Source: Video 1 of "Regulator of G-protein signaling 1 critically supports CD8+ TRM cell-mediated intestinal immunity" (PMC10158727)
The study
Rgs1 regulates G-protein signalling, including from chemokine receptors. The authors transfer ovalbumin-specific OT-I CD8+ T cells with or without Rgs1 into mice infected through the gut with Listeria monocytogenes expressing ovalbumin, and test what Rgs1 does in these cells.

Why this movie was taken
To compare the behaviour of the two genotypes in the same living tissue. Equal numbers of both cell types were co-transferred. The small intestine of an anaesthetised mouse was exposed for intravital two-photon microscopy, showing villi. A title card gives the colours: red, OT-I Rgs1+/+ (tdTomato); green, OT-I Rgs1-/- (GFP); white, CD11c+ cells (YFP reporter); blue, autofluorescence (the paper's related still image instead attributes blue to Hoechst-stained epithelial nuclei). Single panel, scale bar 30 µm; the clock reads about 13 min 20 s at the end. File order suggests day 8 after infection, but no label in the frames seen confirms this.

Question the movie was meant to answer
How do OT-I cells with and without Rgs1 move within the small intestinal mucosa, and do they differ?

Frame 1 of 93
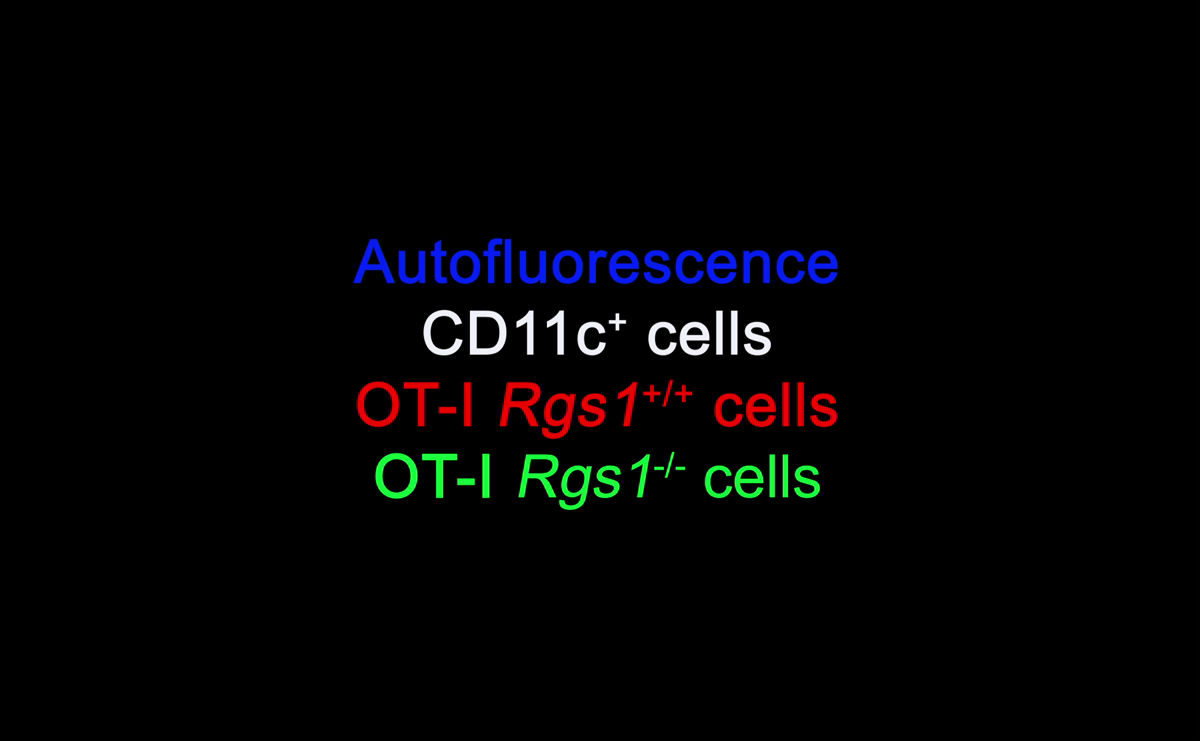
Antigen-specific CD8+ T cells patrol the small intestinal villus, where a single layer of epithelium covers a core of lamina propria containing capillaries, a lymphatic and CD11c+ dendritic cells and macrophages. After gut infection, activated CD8+ T cells leave the lymphoid tissue, enter the mucosa with the help of the integrin α4β7 and the chemokine receptor CCR9 [PMC3510197], and crawl through the lamina propria and along the epithelium, where some settle as resident memory cells. In other tissues pertussis toxin slows such crawling, so Gαi-coupled receptors contribute, although chemokines may tune speed more than they steer [PMC5063845]. Rgs1 speeds GTP hydrolysis on Gα and so shortens each signal [PMC3026965]. A cell without Rgs1 should therefore signal longer, which could make it faster or more responsive to chemokine, or could leave it drawn away or held by a competing cue; the direction cannot be assumed.

The experiment puts tdTomato-labelled Rgs1+/+ and GFP-labelled Rgs1-/- OT-I cells in the same villi, so both meet the same chemokines, antigen and CD11c+ neighbours. Because equal numbers were transferred, their relative abundance may also be informative, though it would mix entry, survival, expansion and retention.

This opening frame is only the key naming the four signals. It shows no tissue, so the cells' positions, numbers and motility are still unknown.

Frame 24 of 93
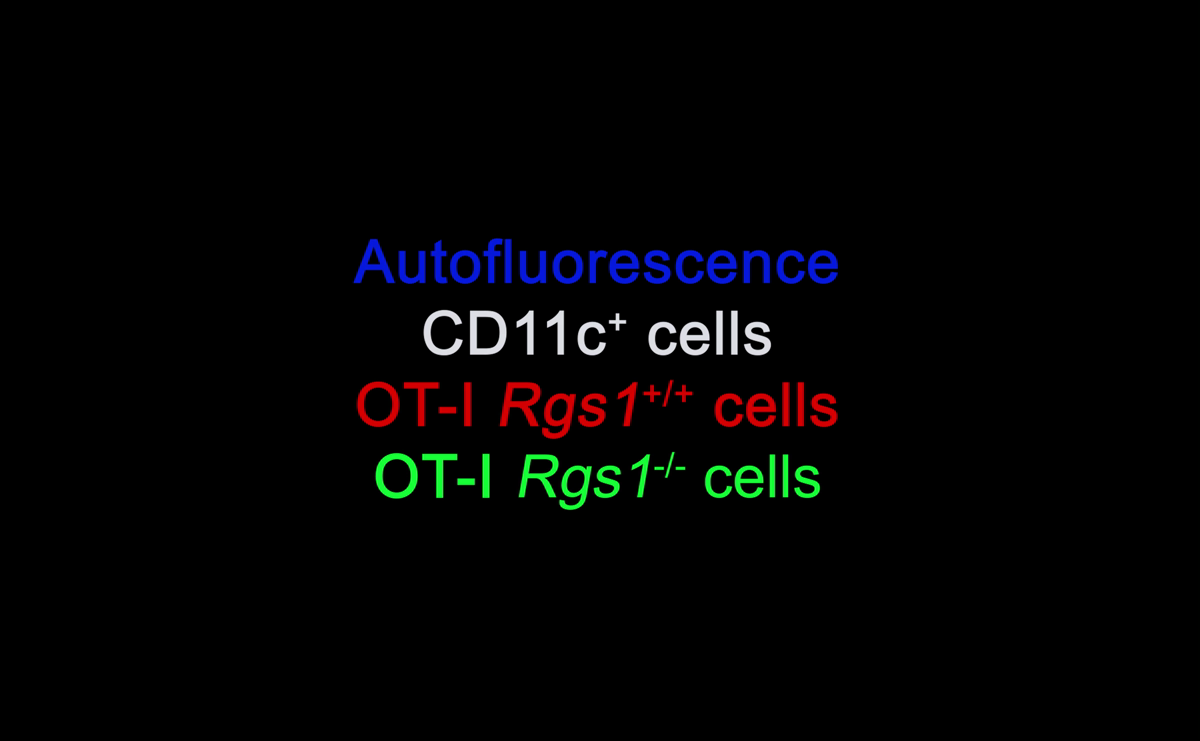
No tissue has appeared yet: the key naming the four signals stays on screen and only begins to fade, so nothing has been learned about the T cells, and none of this interval counts as biological time.

When the villi appear, the most useful evidence will be how each T cell behaves over minutes. In other tissues, a crawling T cell stretches into a polarised shape with a leading edge and a trailing uropod and covers several micrometres per minute, whereas a cell held by antigen or adhesion rounds up or probes on the spot. If loss of Rgs1 prolongs Gαi signalling enough to matter here, Rgs1-/- cells should differ from their Rgs1+/+ neighbours in speed, straightness or time spent arrested. Movement shared by T cells, CD11c+ cells and epithelium together would instead mean peristalsis, breathing or drift of the gut.

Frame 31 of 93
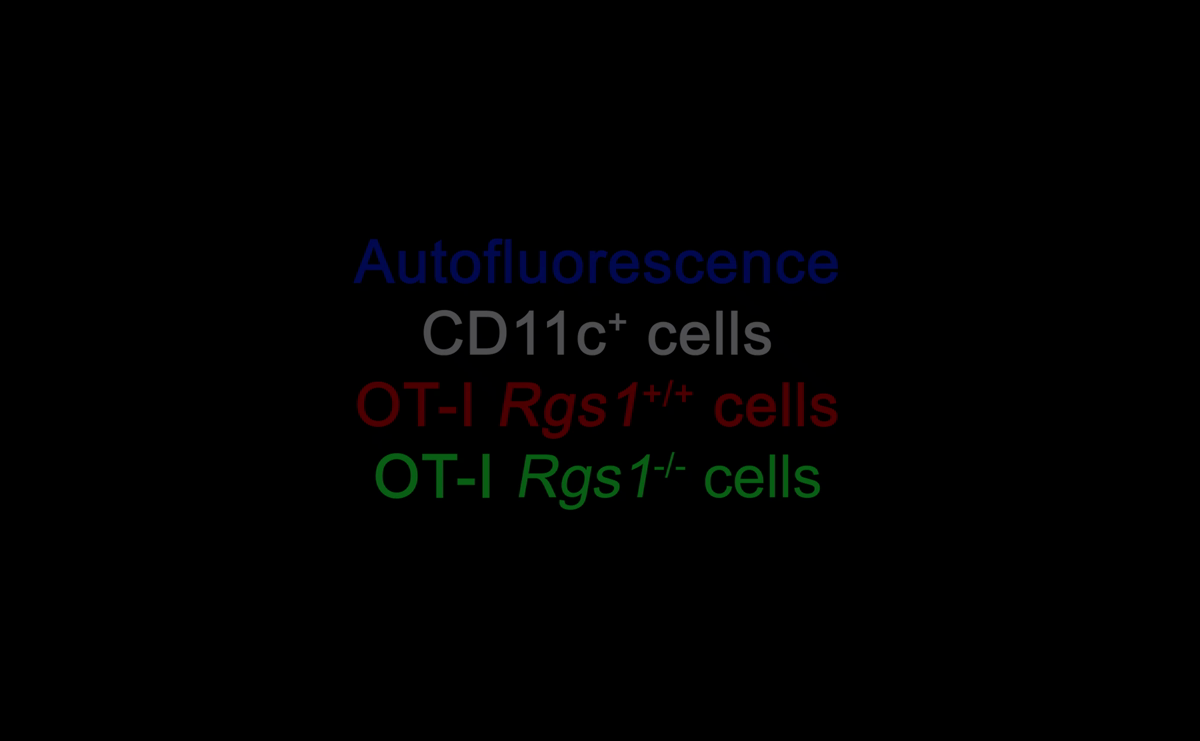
The villus and its T cells are still out of view: the key is only fading to black, which is a video transition and not a loss of fluorescence from any cell. Nothing here tests whether Rgs1 alters T-cell movement.

One point will matter for reading the tissue when it appears. CD11c+ cells in the lamina propria can present antigen to CD8+ T cells and can also secrete chemokines, so an OT-I cell lingering beside one could be held by T-cell receptor contact, by integrin adhesion or by a local chemokine source. Proximity alone will not separate these. If Rgs1-/- and Rgs1+/+ cells sharing the same neighbourhood behave differently, a cell-intrinsic effect of Rgs1 becomes more likely than a difference in their surroundings.

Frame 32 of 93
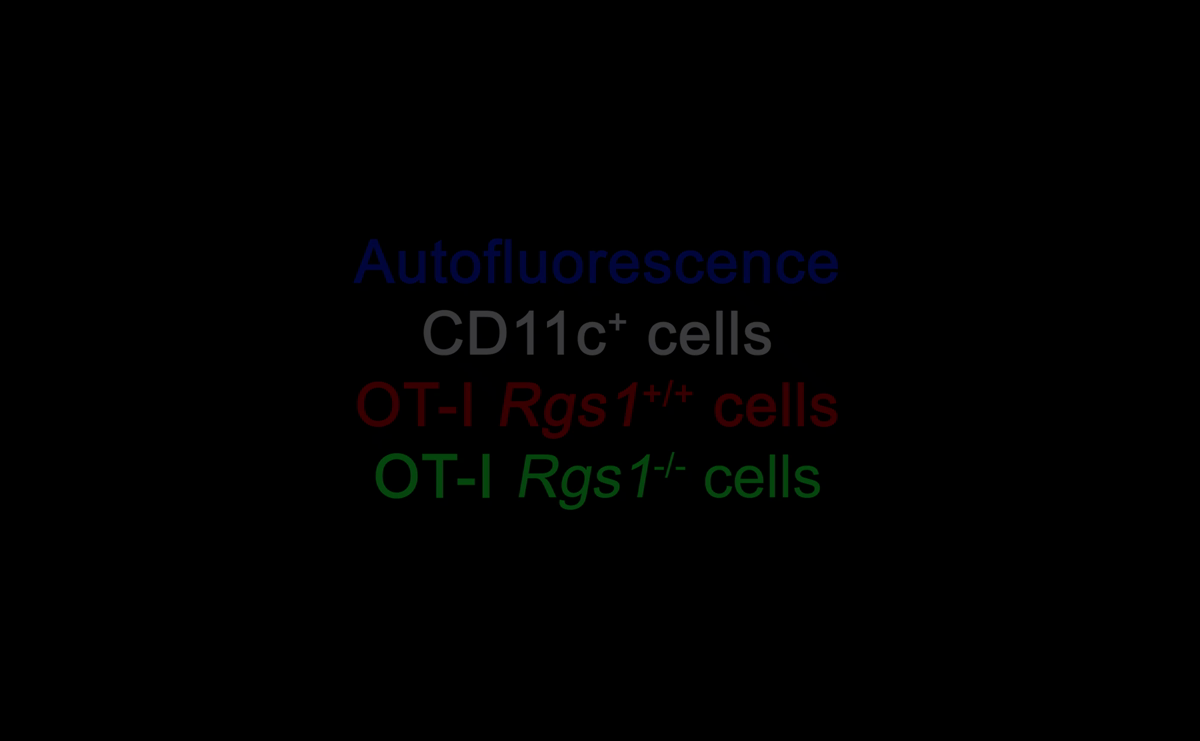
No T cell, CD11c+ cell or villus is visible yet: the key has only dimmed one step further, so this interval reports nothing about the biology and the effect of Rgs1 on motility remains untested.

One caution applies before the tissue appears. The two genotypes carry different fluorescent proteins, and GFP and YFP emit at overlapping wavelengths, so a GFP-labelled Rgs1-/- T cell lying against a YFP-labelled CD11c+ cell may be harder to separate from its neighbour than a tdTomato-labelled Rgs1+/+ cell would be. That could bias apparent contacts or cell counts between genotypes. Displacement of a clearly isolated cell over time should be less affected, and is therefore the safer comparison. Shape will help too, since CD11c+ cells in the lamina propria are typically branched and stay in place, whereas T cells are compact and, when free to crawl, change position.

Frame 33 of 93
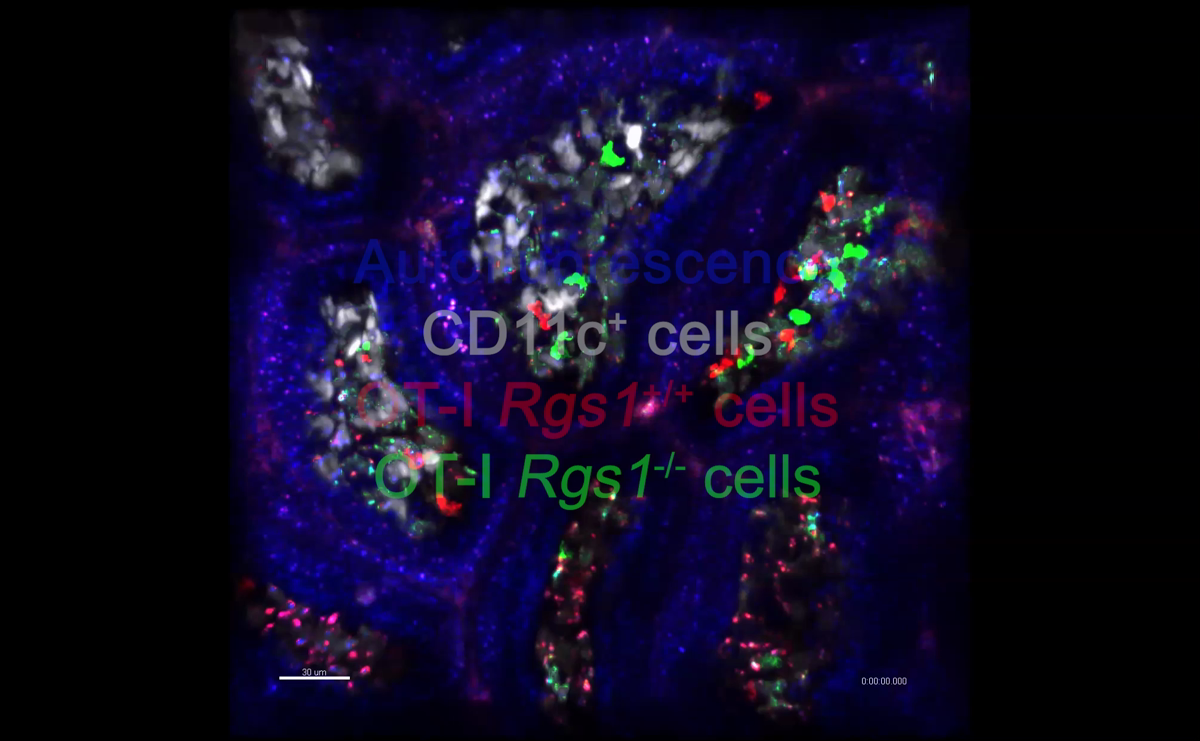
Both OT-I genotypes have reached the villus mucosa by day zero of the clock (0:00), so cells lacking Rgs1 can evidently enter and persist here. Rgs1+/+ and Rgs1-/- cells, roughly 10 µm across and often irregular in outline, lie mostly in the lamina propria cores, which are surrounded by epithelium. One villus holds many of both, while its neighbours hold few. That patchiness probably reflects local entry, antigen or retention cues shared by both genotypes, though one optical section could also miss cells. Neither genotype is obviously scarcer, but this is one field.

CD11c+ cells pack several cores, some around dark spaces that may be vessels. They look plumper and less branched than I suggested, so shape alone will separate them poorly from T cells. The many specks a few micrometres wide, often of mixed signal, are too small for whole T cells and may be autofluorescent granules or cell debris. Motility cannot yet be judged from this single time point.

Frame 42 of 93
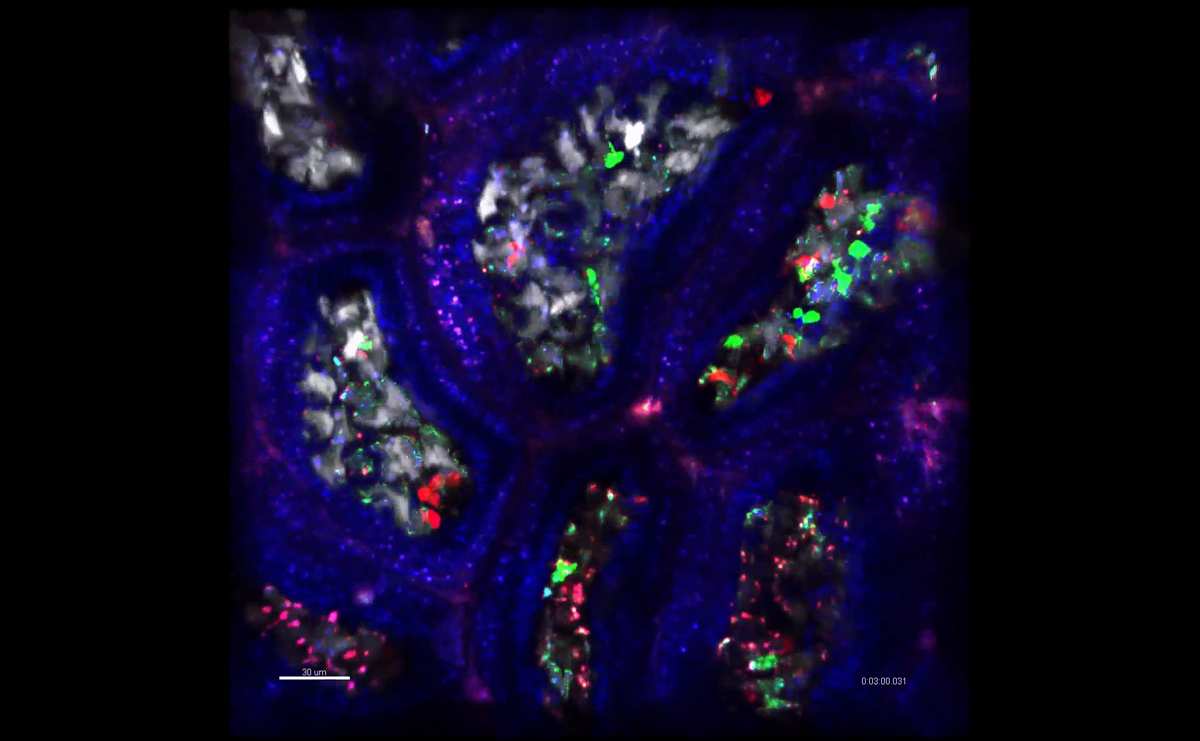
Both genotypes crawl at similar speeds, but both also include cells that stay put, so three minutes show no clear Rgs1-dependent difference. The villi and the fluorescent granules in the epithelium barely shift, so the cells are moving themselves rather than riding gut motion.

In the large villus, one Rgs1+/+ cell stretches as it passes CD11c+ cells and ends almost 30 µm deeper in their cluster; it averages roughly 9 µm/min but makes about 16 µm of this in one minute. One Rgs1-/- cell crosses about 11 µm in 80 s toward the side of the lamina propria, where it meets a second Rgs1-/- profile. An elongated Rgs1-/- profile then travels straight along a line just inside the border with the epithelium, covering about 13 µm in the last minute. The two may have merged in view, or one may have left the optical plane. Stretching and travel along one line would fit actin-driven crawling guided by basement membrane, a vessel wall or stromal fibres.

Elsewhere, an Rgs1-/- cell stays beside a bright CD11c+ cell while changing shape, and several cells of both genotypes in the crowded villus hardly move. Adhesion or antigen contact could hold them. Rgs1+/+ cells also gather at one end of another core.

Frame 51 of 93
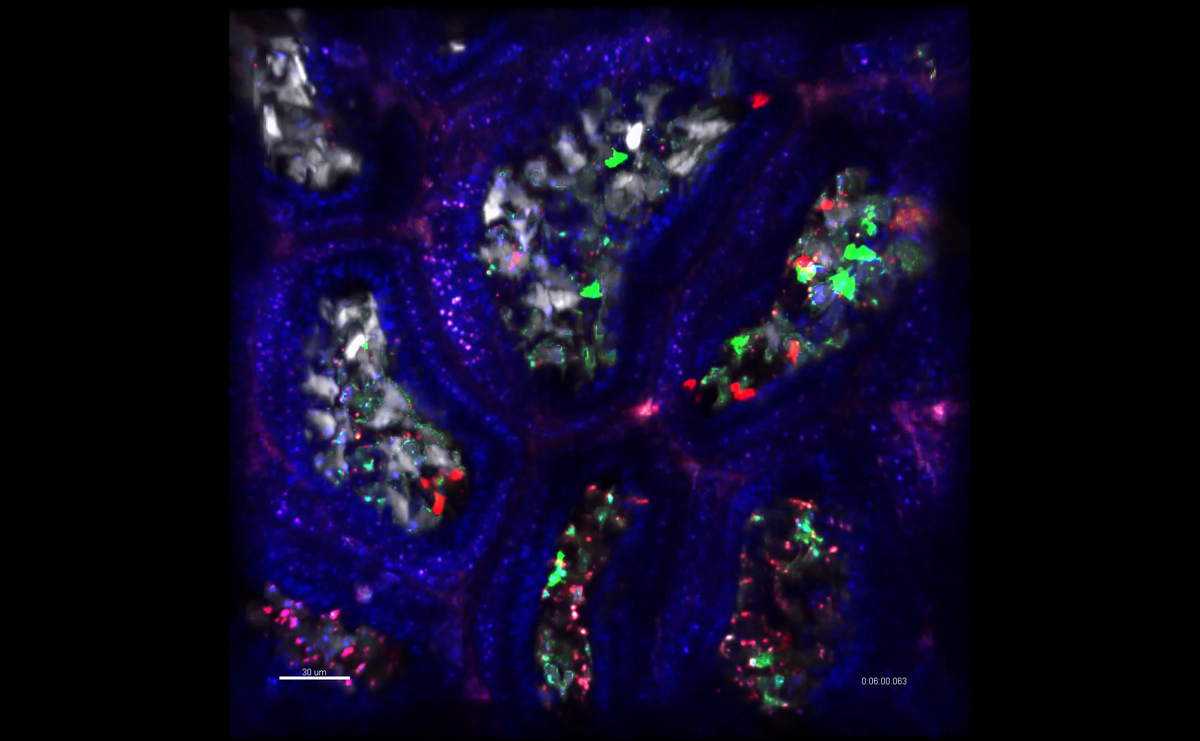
Both genotypes now mostly probe in place, and the cells that crawled earlier have slowed, so their motility looks stop-and-go rather than set by genotype. In the large villus, the Rgs1+/+ cell that had crossed the CD11c+ cluster stays there, dimmer and changing shape. The Rgs1-/- profile that had travelled along the line inside the lamina propria border draws in its trailing end, rounds up and halts, ending within about 5 µm of where it was. Retracting and re-extending actin-rich protrusions could produce this, with adhesion or antigen contact holding the cell.

Rgs1+/+ cells gathered at one core's end reshape without dispersing, and an Rgs1-/- cell still sits beside its bright CD11c+ neighbour.

In the crowded villus, two rounded Rgs1-/- cells disappear one after the other; the larger, which had barely moved for over four minutes, is gone within 20 s. At about the same time, 5:00, an Rgs1+/+ cell appears just beyond the core's tip, perhaps in the epithelium. Because these cells come and go without a traceable path, movement through the optical plane is likeliest, and in-plane displacement may understate motility in either genotype.

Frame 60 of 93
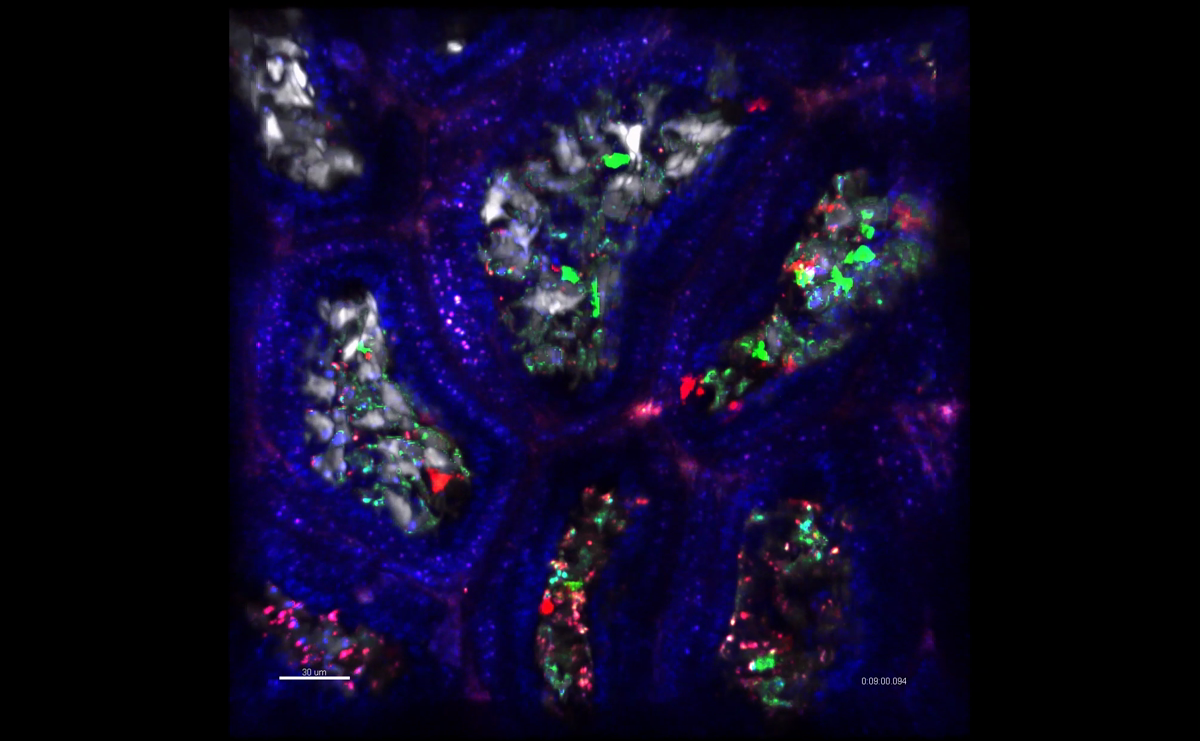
Cells of both genotypes switch again between crawling and holding still. In the large villus, the compact Rgs1-/- cell restarts, bends around a CD11c+ cell and rounds up about 12 µm away. An Rgs1+/+ cell moves about 14 µm among the CD11c+ cells until it lies against it, then fades, probably by leaving the optical plane.

A second Rgs1-/- profile appears on the line just inside the lamina propria border and shifts roughly 10 µm in a minute while thinning into a streak. A second run along this line supports guidance there; basement membrane, a vessel wall or a vessel lumen could confine it.

Rgs1+/+ cells are most active at the crowded villus's tip. The small profile beyond the core enlarges, stretches to almost 20 µm as it curves round the tip, shows as two pieces at 8:00 and gathers again, so more of a cell, or a second cell, has come into view. Another Rgs1+/+ cell flattens along the base of the epithelium and dims. Both could be crawling along the basement membrane or crossing it, which this view cannot resolve.

Arrest is also shared: an Rgs1+/+ cell enters view in a narrow core and stays rounded in place, while the Rgs1-/- cell remains beside its bright CD11c+ neighbour. The Rgs1+/+ cluster at one core's end shrinks to one main profile, so it was less stable than it seemed. No consistent genotype difference is apparent by eye.

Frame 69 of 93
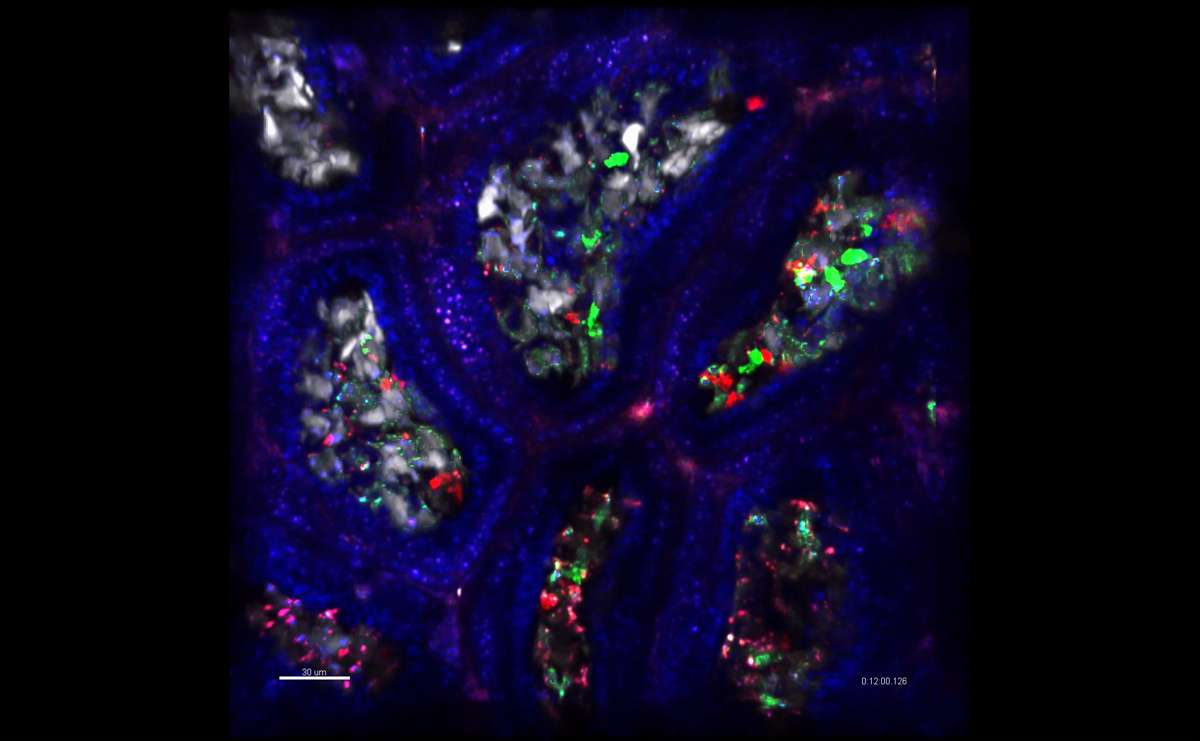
Two Rgs1-/- cells in the large villus meet and line up along one straight path, which strengthens the idea that a structure there guides crawling. The cell among the CD11c+ cells stretches across to meet the streak. They touch, then separate along the path until they lie about 35 µm apart. The lower one covers roughly 16 µm in 80 s, near 12 µm/min, while the upper one moves less; the tissue jerks by up to about 4 µm around this time, too little to explain it. Contact makes it uncertain which cell is which. Opposite movement argues against passive transport by blood. This is the same line used in the first minutes, and because it lies just inside the lamina propria border a vessel wall or stromal fibres may fit better than epithelial basement membrane.

Rgs1+/+ cells also move: the one at the crowded villus's tip appears to draw back into the core by about 15 µm. On the flank of another core, an Rgs1+/+ signal first seen as a blur at the epithelial border is followed by a sharp cell about 17 µm away beside a CD11c+ cell; it may have entered the core from the epithelium, or a different cell may have come into focus. Yet the Rgs1-/- cell beside the bright CD11c+ cell remains held, and an Rgs1+/+ cell at that other core's end reshapes with little travel. Both behaviours still occur in both genotypes.

